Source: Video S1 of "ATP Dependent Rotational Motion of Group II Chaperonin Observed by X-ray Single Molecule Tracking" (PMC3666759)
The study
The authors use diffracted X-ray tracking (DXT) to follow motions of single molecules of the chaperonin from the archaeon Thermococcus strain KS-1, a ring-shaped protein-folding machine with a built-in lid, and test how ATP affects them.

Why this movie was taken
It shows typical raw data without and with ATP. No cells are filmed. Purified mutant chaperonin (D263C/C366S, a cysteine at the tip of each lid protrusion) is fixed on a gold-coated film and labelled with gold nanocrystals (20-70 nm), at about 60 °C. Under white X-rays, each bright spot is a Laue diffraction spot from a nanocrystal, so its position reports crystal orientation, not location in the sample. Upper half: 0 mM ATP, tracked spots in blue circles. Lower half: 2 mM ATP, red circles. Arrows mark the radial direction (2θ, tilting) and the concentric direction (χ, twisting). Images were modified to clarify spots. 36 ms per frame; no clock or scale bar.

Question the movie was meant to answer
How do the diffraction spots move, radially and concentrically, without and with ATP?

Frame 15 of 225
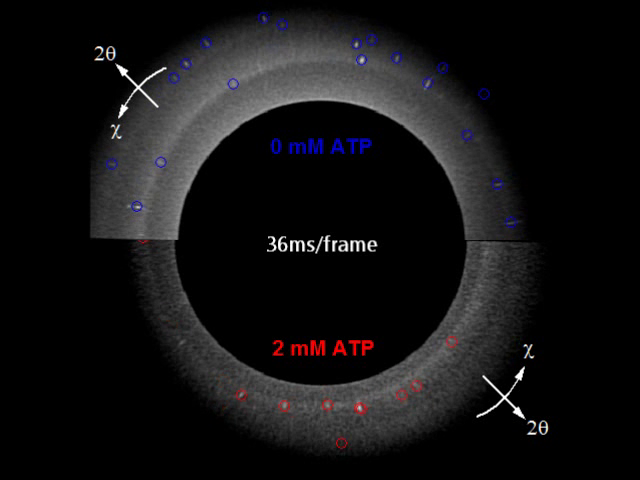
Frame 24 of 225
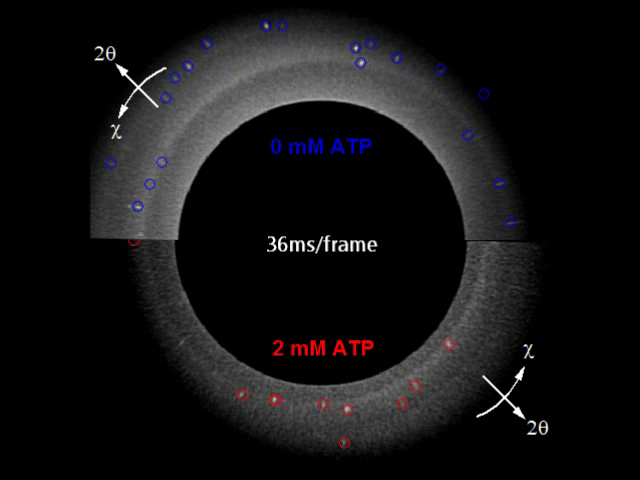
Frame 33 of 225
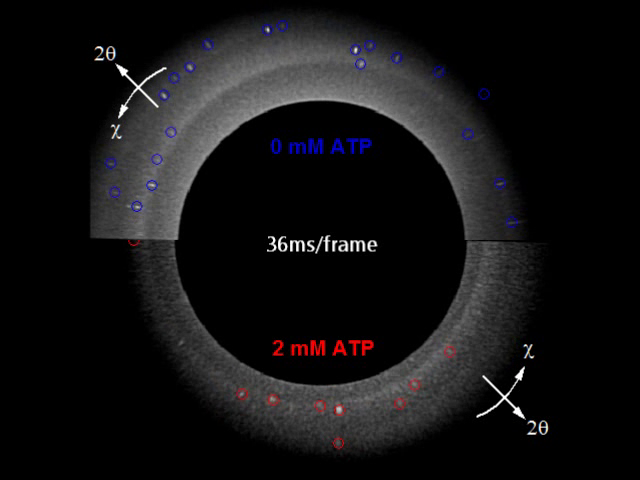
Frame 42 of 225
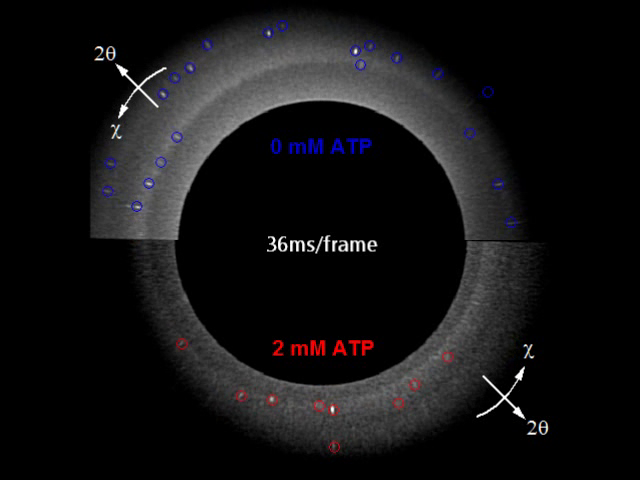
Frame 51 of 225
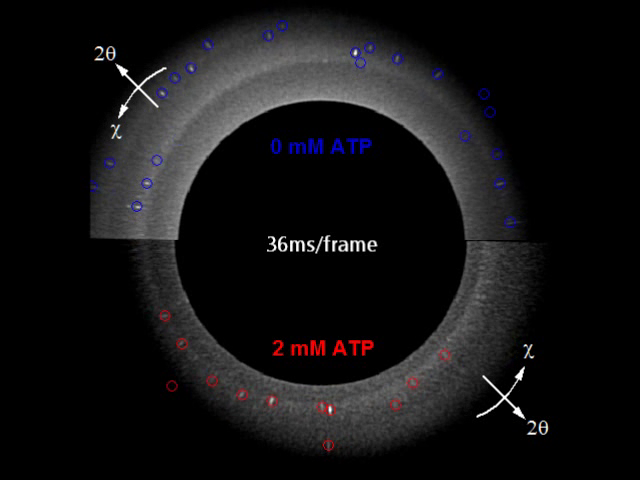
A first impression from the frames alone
One complex rotates almost steadily one way while its neighbours stop and reverse. Seen: this spot moves against the χ arrow throughout its track, about 13° between frames 20 and 140 (roughly 1 s), mostly in small steps, then about 4° by frame 145 before the track ends. It does not share the reversal of nearby spots at 96-123. The notes mention it piecemeal as evidence against film rotation but not as a sustained, nearly constant-rate turn. Inference: slow driven ring rotation, slow unwinding of a twisted linker, or creep under a constant torque. Its independence from the reversing group means that one shared pull cannot explain all twisting in ATP.

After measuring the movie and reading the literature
One nanocrystal turns steadily while neighbours reverse
With ATP present, one gold crystal, nominally attached to a chaperonin, turned about 11 degrees the same way for about a second while four of five visible neighbours swung back, but the movie cannot show what turned it.

The tests that would settle the cause (crystals on linkers alone, single tracks without potassium or with ATP-AlFx, repeat fields) are not in this movie or among the paper's figures, so the mechanism is untested.

Each bright spot reports how one gold nanocrystal, nominally glued to a chaperonin ring, is oriented. The claim is that one spot in the ATP half turned one way for about a second while neighbours stopped and reversed.

The spot is real. The movie holds 50 distinct exposures; the spot is visible in 28, frames 19-144, as a continuous line in intensities read without using the drawn circles. It turned 11.0° in 0.90 s against the χ arrow, or 14.6° with two less secure final jumps. Of 27 steps, 26 share a sign. Its mean-squared displacement grows with exponent 1.79 before those jumps, outside the range of a shuffled walk. Two parts of the claim fail: the last circle has no spot under it, and the rate varies, 0.68, 0.29, then 0.39° per exposure.

The contrast with neighbours holds for one interval. Four of five visible movers swing back 3-10° while this one advances 2.4°. Earlier all five go the same way as the target. One-way turning is not unique either: 4 of 11 visible movers, target included, pass the same test, two more weakly, all clockwise, and two other tracks turn further. None of 28 tracks without ATP ranges over 1°, but that is one field. Some spots never turn, so the film did not rotate.

The cause is inference. ATP-driven reopening is possible: the paper ascribes clockwise turns to it and finds large χ motion only with ATP and potassium. But hydrolysis takes several seconds per ATP, neighbours move in concert, and the scatter is far too small for a loose tether. A stiff attachment, creeping or carried under a slow torque from bonding strain, surface contact, a clump or flow, fits better. Beam heating and radiation pressure give the same quadratic signature, though far more slowly in the published case.

The source paper plots one-way χ tracks in both senses, cut at 10 mrad, and long concentric traces without time. It does not analyse long runs or concerted motion. Related papers report population biases. What remains new is one measured, unclipped run and its brief independence from four neighbours.

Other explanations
1. ATP-driven ring untwisting or twisting (about 30%). For: 0 of 28 without ATP; the paper assigns CW to reopening and shows CW and CCW about equally often at 2 mM ATP; 11° fits within the cited 45° apical rotation. Against: about 8 ATP per minute, so no cycle is resolved; opposite to closure; 6 of 6 one-way tracks share a sense and neighbours move in concert (correlations 0.73-0.88 for three), unexpected for independent molecules at steady state; high torque estimate. On-screen sense is assumed to match the paper's top view.
2. Diffusion with persistent steps (about 8%). Against: exponent 1.79, step autocorrelation 0.07. For: post-hoc choice; P=0.035 at rho 0.8.
3. Stitched or misplaced track (about 3% for u4-u29, about 35% for the last two jumps). Against: continuous raw line and SNR.
4. X-ray torque, heating or convection as sole cause (about 4%). For: both add a quadratic MSD term. Against: published 1e-6 rad/s in a gel; nothing similar in 28 tracks without ATP. Not excluded as a contributor.
5. Whole-film or detector rotation: excluded by static spots.

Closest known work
Nearest: PMC3666759 (source, opened): one-way CW and CCW χ tracks with ATP. Left as new: one unclipped run of about 190 mrad (u4-u29), its drift-like MSD, and its contrast with 4 of 5 reversing neighbours.
PMC5413064 (passages read): fungal CCT, extra peak near -40 mrad/s in χ 4-6 s after ATP release; population level, CCW, about five times slower.
PMC10573753 (passages read): mammalian CCT, Gaussian χ displacements, mean bias about -0.3 mrad at 0.1 s, not ATP-specific.
PMC5929357 (passages read): beam heating, convection or radiation pressure gives quadratic MSD; same signature, different system, far slower.
PMC10573657 (passages read): DXT review that dismisses thermal excitation because no unidirectional increase in crystal motion was seen; cites X-ray radiation pressure on gold nanocrystals (Sasaki 2006, not opened).
PMC5979372 (passages read): chaperonin by DXT and electron tracking; no directional run in the passages returned.

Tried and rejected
Fixed-film rotation (static spots); stitched track, except for the last two jumps; centre error; simple random walk; one rigid crystal giving all spots (neighbours change χ by different amounts); match to a Figure 1C trace (by eye). Nearly constant rate rejected. Final circle at frame 145 rejected as having no spot. Uniqueness of the one-way run rejected (4 of 11 movers). Tracks 29 and 41 dropped as mostly empty circles.

